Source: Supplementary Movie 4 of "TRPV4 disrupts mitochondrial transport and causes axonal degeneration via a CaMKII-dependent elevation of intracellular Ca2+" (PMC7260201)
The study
The authors express human TRPV4, a calcium-permeable cation channel, in Drosophila neurons. They compare no TRPV4, wild-type TRPV4, the neuropathy-causing mutant R269C, and R269C with a second engineered mutation, M680K, known to block the channel pore. They ask what these variants do to neurons.

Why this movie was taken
It is one of a set of four comparing these genotypes without any added drug; this one is R269C+M680K. It shows the axonal projections of class IV dendritic arborization (C4da) sensory neurons in the ventral nerve cord of a dissected larva. The neurons express a membrane-bound (myristoylated) calcium sensor, GCaMP5, shown in grey and brighter when calcium rises. The preparation is bathed in HL3 saline with 2 mM calcium. Single widefield view, 63x oil objective, 4 frames per second for about 1 min; the clock runs from 0 to 58 s. Scale bar 10 µm.

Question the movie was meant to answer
Does calcium in these axonal projections change over time without stimulation in this genotype and, if so, where and how often?

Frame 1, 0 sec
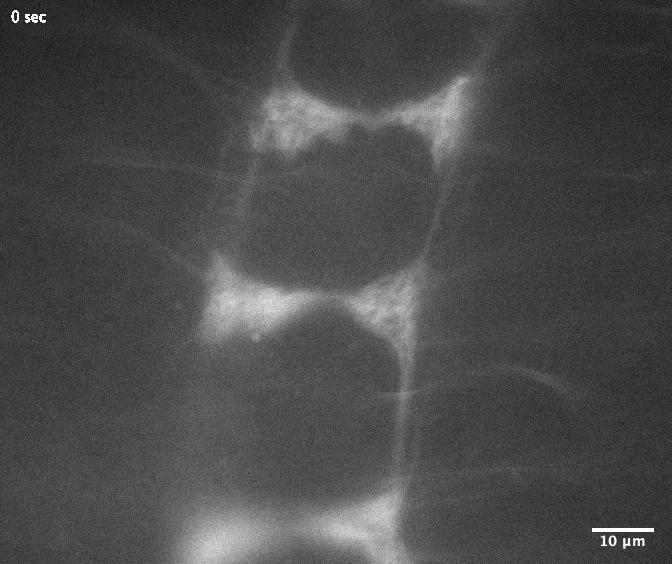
Class IV da neurons are the larva's body-wall nociceptors. Each sends an axon into the ventral nerve cord, where it branches beside the midline, crosses in a commissure and runs to neighbouring segments, so that together the axons build a ladder. Three rungs are visible here: dense, mesh-like terminal fields on either side of the midline, joined by narrow commissures and by thin longitudinal connectives. The faint lateral fibres are probably axons entering from the periphery.

Normally, noxious input triggers spikes that open voltage-gated calcium channels in these terminals, driving transmitter release onto central neurons. TRPV4 adds a foreign calcium route. Neuropathy mutations such as R269C, in the cytoplasmic ankyrin repeats, have been linked in other work to excess channel activity. M680K blocks the pore, so this genotype tests whether any spontaneous calcium activity needs ion flow through TRPV4: if so, the terminals should stay quiet despite 2 mM calcium outside.

At time zero the projections are intact and no branch or segment stands out as flaring. The terminal fields outshine the connectives, probably because they pack more sensor-bearing membrane; the blurred posterior field lies out of focus. One frame gives only a baseline, not the calcium level or its dynamics.

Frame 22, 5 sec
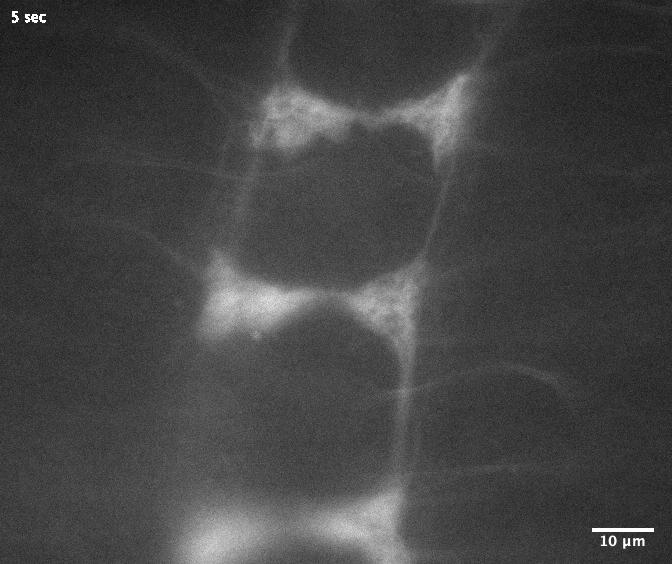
The C4da axons show no large flare in these first five seconds, but they are not perfectly still. At about 1.5 s both terminal fields of the most anterior segment brighten briefly, by about 15% on the side whose posterior field is blurred and 8% on the other, together with their commissure, and settle within about a second. The next two rungs barely change. The rise keeps the mesh pattern of the terminals and does not show in the surrounding haze, so it is probably a small calcium rise rather than a change of focus or light.

A burst of a few spikes opening native voltage-gated calcium channels would have this speed and reach, since axons crossing in the commissure could carry it to both sides. That is a guess: the movie records no voltage. It need not involve TRPV4, whose pore should be blocked.

A few lateral fibres look fainter and others crisper, which goes with a slight focus shift, so it should not be read as calcium moving along those axons. Whether the pore matters can only be judged against the companion genotypes.

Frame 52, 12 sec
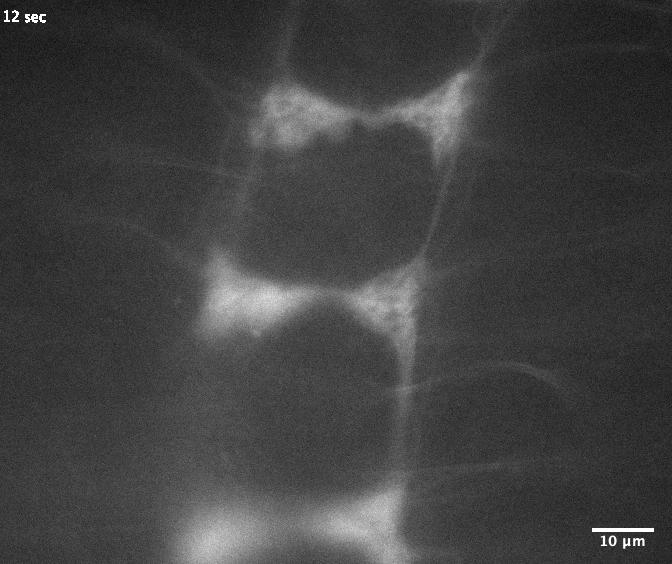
The C4da axons are quieter between 5 and 12 seconds: no terminal field, commissure or connective rises clearly above a few per cent, and the GCaMP5 signal keeps the same ranking among segments and between the two sides. The picture as a whole dims, but the diffuse haze accounts for it. Once the haze is subtracted the terminal fields have not lost signal since the start, so neither strong sensor bleaching nor a fall in calcium needs to be invoked for them; bleaching of out-of-focus and background fluorescence is the likelier cause.

This stretch makes frequent, large calcium entry less likely, as expected if M680K keeps TRPV4 from passing ions. It also suggests these neurons are not firing strong bursts on their own here, since bursts would probably admit calcium through their native voltage-gated channels as well. A very local rise could still escape notice. A steady signal does not mean that calcium is low, either: without a calibration, a constant influx balanced by pumps and exchangers would look equally flat.

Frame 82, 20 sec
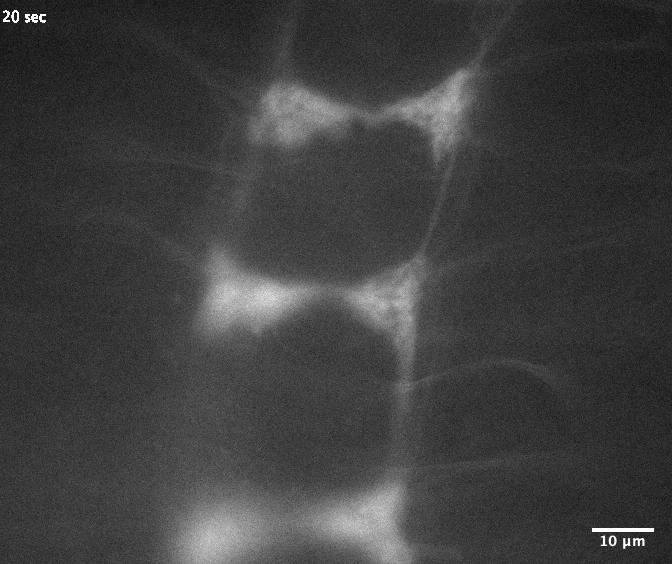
The C4da terminals are briefly active in this interval. At about 14 s both terminal fields of the middle segment brighten by about 10%, both posterior fields by 6-7%, and the commissure and in-focus connective between them by about 8%; the anterior segment takes part weakly, on one side only. The rise peaks within a single quarter-second step and is mostly gone half a second later. Smaller rises of 8-10% follow at about 15, 17 and 17.5 s, each strongest on one side.

Haze between the rungs stays flat, so this is not a lamp flicker, and the terminals scale up in place rather than sharpen. A small calcium rise is the best reading. Its appearance in several fields at once would follow if spikes travelled along axons that branch across the midline and along the connectives, or if the cells shared an input.

TRPV4 channels are tetramers (PMC7933254), and the only human subunits expressed here should carry M680K, so probably no working TRPV4 pore can form. These rises therefore probably use the neurons' own channels. No large flare occurs, although the R269C ankyrin repeats should still be present.

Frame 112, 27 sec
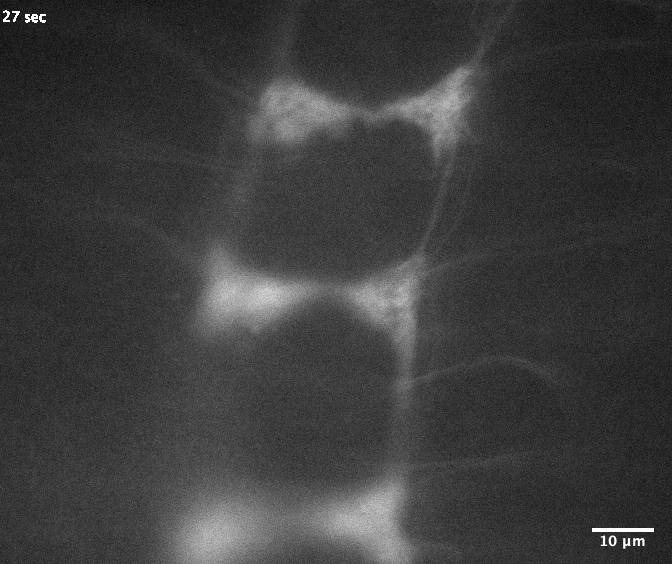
One C4da terminal field shows a small calcium rise of its own. At about 25 s the anterior field on the side whose posterior field is blurred brightens by about 13%, together with part of its commissure, and falls back over roughly a second. The field across the midline and the fields of the next segments do not follow. Unlike the rise at 14 s, this one is confined to one terminal field, so the cells are not always driven together; a spike or short burst in one or a few axons entering that hemisegment would fit.

Beside the connective linking the two anterior in-focus segments, a second fine strand is now easier to see. It has been sharpening gradually along with nearby lateral fibres, as a slow focus change would produce, so it is probably a separate axon of the bundle coming into focus rather than one filling with calcium.

No large flare has occurred in 27 seconds, which fits a pore-blocked TRPV4 adding no obvious bursts of calcium entry. It does not exclude a constant small leak, and this is a single animal.

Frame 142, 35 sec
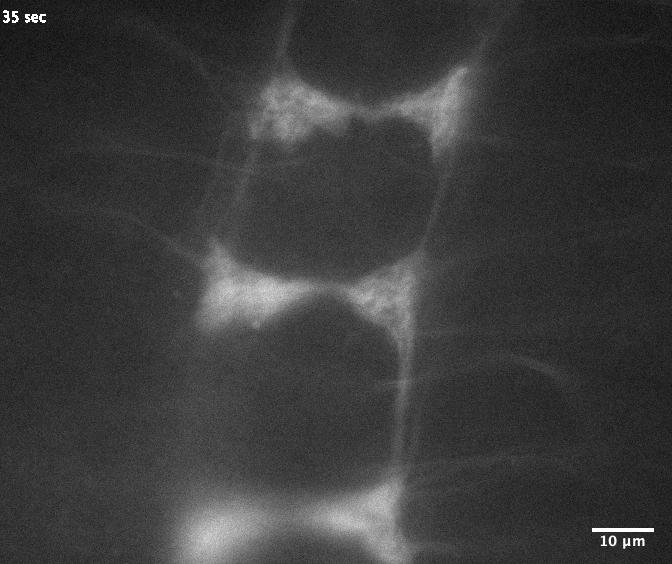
The C4da projections show no clear calcium event from 27 to 35 seconds, but the nerve cord changes focus abruptly. Within about one second, near 31-32 s, the connective on one side of the two anterior segments resolves into fine separate strands and the adjoining terminal mesh sharpens, while across the midline the second strand noted at 27 seconds blurs away with nearby lateral fibres. A preparation tilting or being refocused would do this. Speed does not separate it from calcium entry; the opposite changes on the two sides, and their persistence after the step, do. The strand was therefore only passing through focus.

One anterior terminal field brightens by about 10% just as the step begins. Part of that is focus, so it cannot be counted as calcium with confidence.

The newly resolved connectives look continuous rather than beaded or broken, so these axons show no obvious degeneration, though fine damage could go unseen. The lack of large flares still fits a blocked TRPV4 pore.

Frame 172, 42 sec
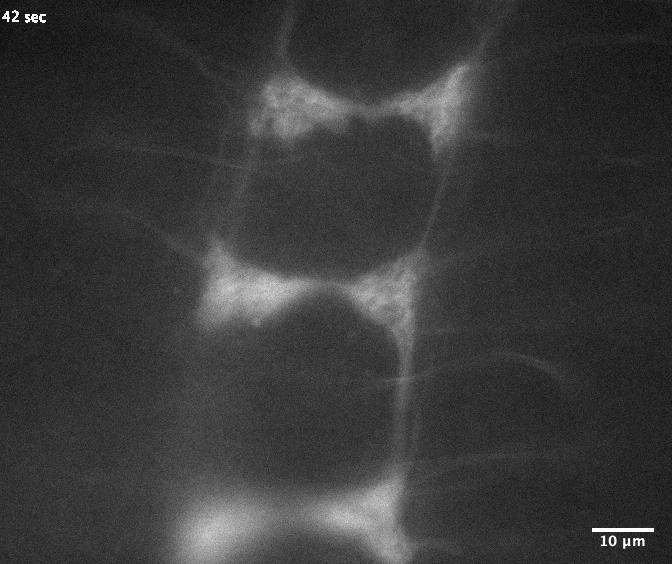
The C4da axons are at their quietest between 35 and 42 seconds: no terminal field, commissure or connective rises by more than about 6%. The terminal fields do not fade here; only the haze around them keeps dimming. A few lateral fibres sharpen or blur a little with focus, and none carries a rise into the terminals it joins.

The quiet covers many cells. Each side of a larval segment has three C4da neurons whose axons enter in one nerve (PMC11360983), so the fields in view probably hold terminals from a dozen or more axons. The small fluctuations that remain are not independent: the middle and posterior fields of the same side tend to move together, while the two sides move separately. Axons that run along a connective to the next segment would produce this pairing, although residual focus jitter could add to it. There is no sign of a wave travelling along the cord.

The lack of large events fits a blocked TRPV4 pore leaving these nociceptors near rest, but a steady, elevated baseline would look the same.

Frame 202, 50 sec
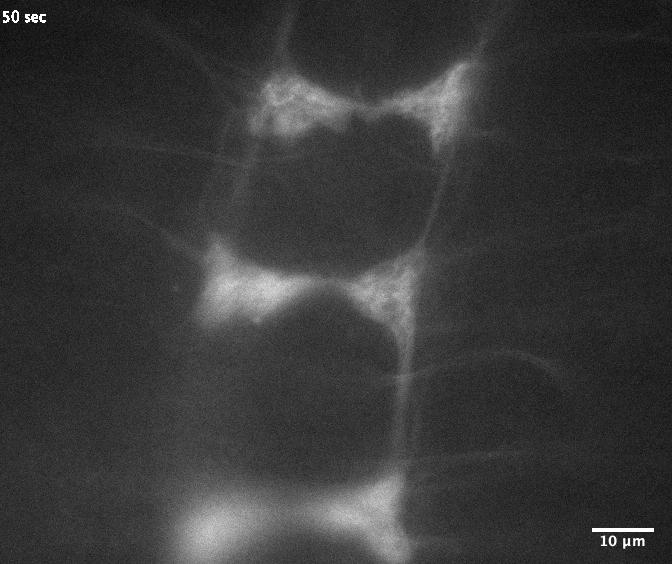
The C4da terminals show another brief rise. At about 44 s the middle terminal field on the side with the in-focus posterior connective brightens by about 15%, with about 10% in that connective and 7% in the posterior field it reaches; the other side changes by about 3% or less. It peaks in a quarter second and is nearly gone half a second later. The signal follows the anatomy of axons linking the two segments on one side, which supports a calcium rise carried along them, probably by spikes, rather than movement or focus.

As this interval ends, both anterior terminal fields begin to brighten by 7-8%, so the crisper look of the anterior mesh at 50 s is at least partly more signal.

The myristoyl anchor holds GCaMP5 at membranes, probably including the plasma membrane, where calcium entering through a TRPV4 pore would first build up. Substantial entry should therefore be picked up before cytoplasmic buffers and pumps dilute it, although openings of single channels would probably still be lost in widefield haze. Nothing of that size appears, as a blocked pore predicts but does not by itself prove.

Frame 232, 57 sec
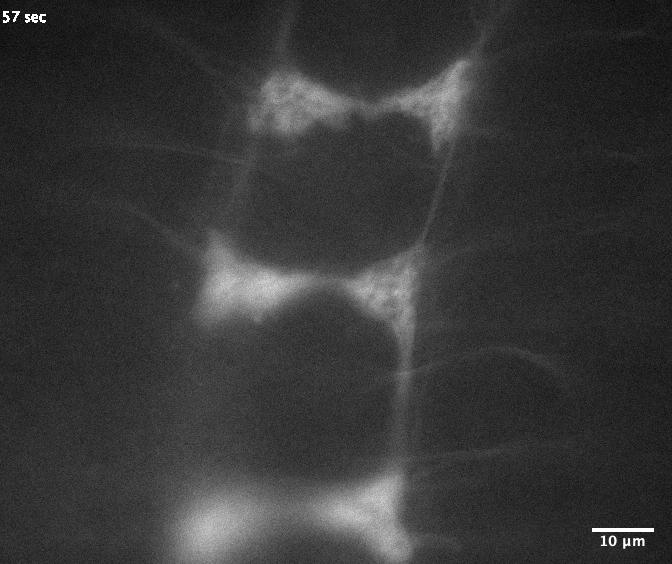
The C4da terminals produce several small rises in these seven seconds, each in a different place. The anterior pair, already brightening at 50 s, peaks on one side at about 51 s, some 11% up. At about 55 s the middle field on the side whose posterior field is blurred rises by 7% and its posterior neighbour by 5%; less than a second later the middle and posterior fields of the other side, with their connective, rise by 8-9%. A last rise of 8% follows in one anterior field near 57 s. Each fades within about a second. The two sides take turns, so the activity belongs to particular groups of axons rather than to the whole cord.

These are modest, whole-field changes. No location shows a large local flare, in this interval or in the recording so far.

If R269C with an open pore shows larger calcium rises in the companion movie, ion flow through TRPV4 would probably be needed for the excess, either carrying the calcium itself or depolarizing the axon enough to open native voltage-gated channels. That inference requires similar protein levels in both genotypes, which this movie cannot show.

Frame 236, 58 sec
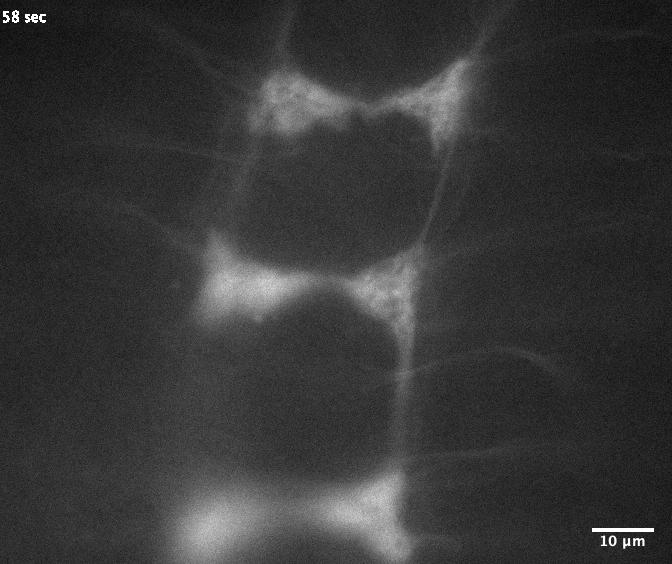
The C4da axons are quiet through the last second. No terminal field rises by more than about 4%, and no branch starts to rise before the recording ends. The lateral fibres and the faint strand beside one anterior connective change only in sharpness while the terminals they join stay level, so this is focus, not calcium.

The saline may help keep the activity small. Standard HL3 is rich in magnesium, at about 20 mM, and magnesium blocks calcium channels (PMC11699522), so the native channels may be held back whatever TRPV4 does. The absence of large rises therefore cannot be credited to the blocked pore alone. The useful comparisons are neurons without TRPV4, which show the resting behaviour in this bath, and R269C with an open pore. If only the open-pore mutant shows large calcium rises, the pore block becomes the likeliest explanation, provided protein levels match.

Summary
C4da nociceptors send axons into the ventral nerve cord, where their terminals form a ladder of mesh-like fields joined by commissures and connectives. In other work, spikes open voltage-gated calcium channels in such terminals and drive transmitter release. TRPV4 would add a second calcium route, which M680K should close while R269C remains in the ankyrin repeats.

From 0 to 58 s the axons showed no large or local calcium flare. They did show small, brief rises of whole terminal fields, 7-15% above baseline, peaking in a frame or two and mostly gone within a second. The clearest came at about 1.5 s (anterior pair), 14 s (middle and posterior segments, both sides), 25 s (one anterior field), 44 s (middle and posterior fields of one side, with their connective) and 51 s (anterior). They are probably calcium: they scale the terminals in place, spare the haze and follow the anatomy. The overall dimming lies mostly in the haze, which lost about 30%; net of haze, the terminal fields kept their signal. The ladder drifted about 2.6 µm without the rungs closing up and changed focus abruptly near 31-32 s, which explains the strands that came and went. The axons looked continuous throughout. Rises this small do not need a TRPV4 pore; spontaneous firing of these cells is known from recordings (PMC4786431).

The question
Calcium does change without stimulation, but only slightly. In traces from every frame, about 11 episodes reached 7% or more in some terminal field, roughly one every 5 s over the whole view, and about five reached 10% or more. One further rise, at 31 s, is confounded by the focus change. No equal dips occurred, so noise alone is unlikely. No spot rose fast by more than 20%, a limit at which a simulated local rise was usually found and a 30% one always. The same test found none in the first companion movie, two in the second and 29 in the third, some above 40%. If the set runs in the listed order (none, wild type, R269C), frequent local rises belong to the open-pore mutant, and this movie resembles neurons without TRPV4, which also showed small whole-field rises. That fits a need for ion flow through TRPV4, but rests on one preparation each and an assumed order. Absolute calcium, protein levels, out-of-focus terminals and very small events remain unresolved. Anterior and posterior are assumed.

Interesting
1. The small rises are spatially organized. Middle and posterior fields of the same side move together (correlation about 0.7), while the anterior segment and the two sides often act alone. Axons spanning two segments, or shared input, could explain this; confidence is moderate, since focus jitter may contribute. Recording spikes from the nerves during imaging, or blocking them with tetrodotoxin, would test it.

2. Fine fibres cross the connectives between rungs, and one continues toward the midline (0, 35 and 50 s). They could be axons with unusual targets, off-target expression or autofluorescent trachea. I am confident they are there, but not what they are. Single-cell labelling with a tracheal marker and confocal stacks would tell.

3. The axons stayed free of large rises under the light needed to excite GCaMP5. In other work, ultraviolet or blue light changes C4da firing much less than noxious heat does (PMC4786431). The small rises could be a weak light response or spontaneous firing; this is a guess. Imaging somata and terminals together while varying light, then adding potassium, would test input and responsiveness.

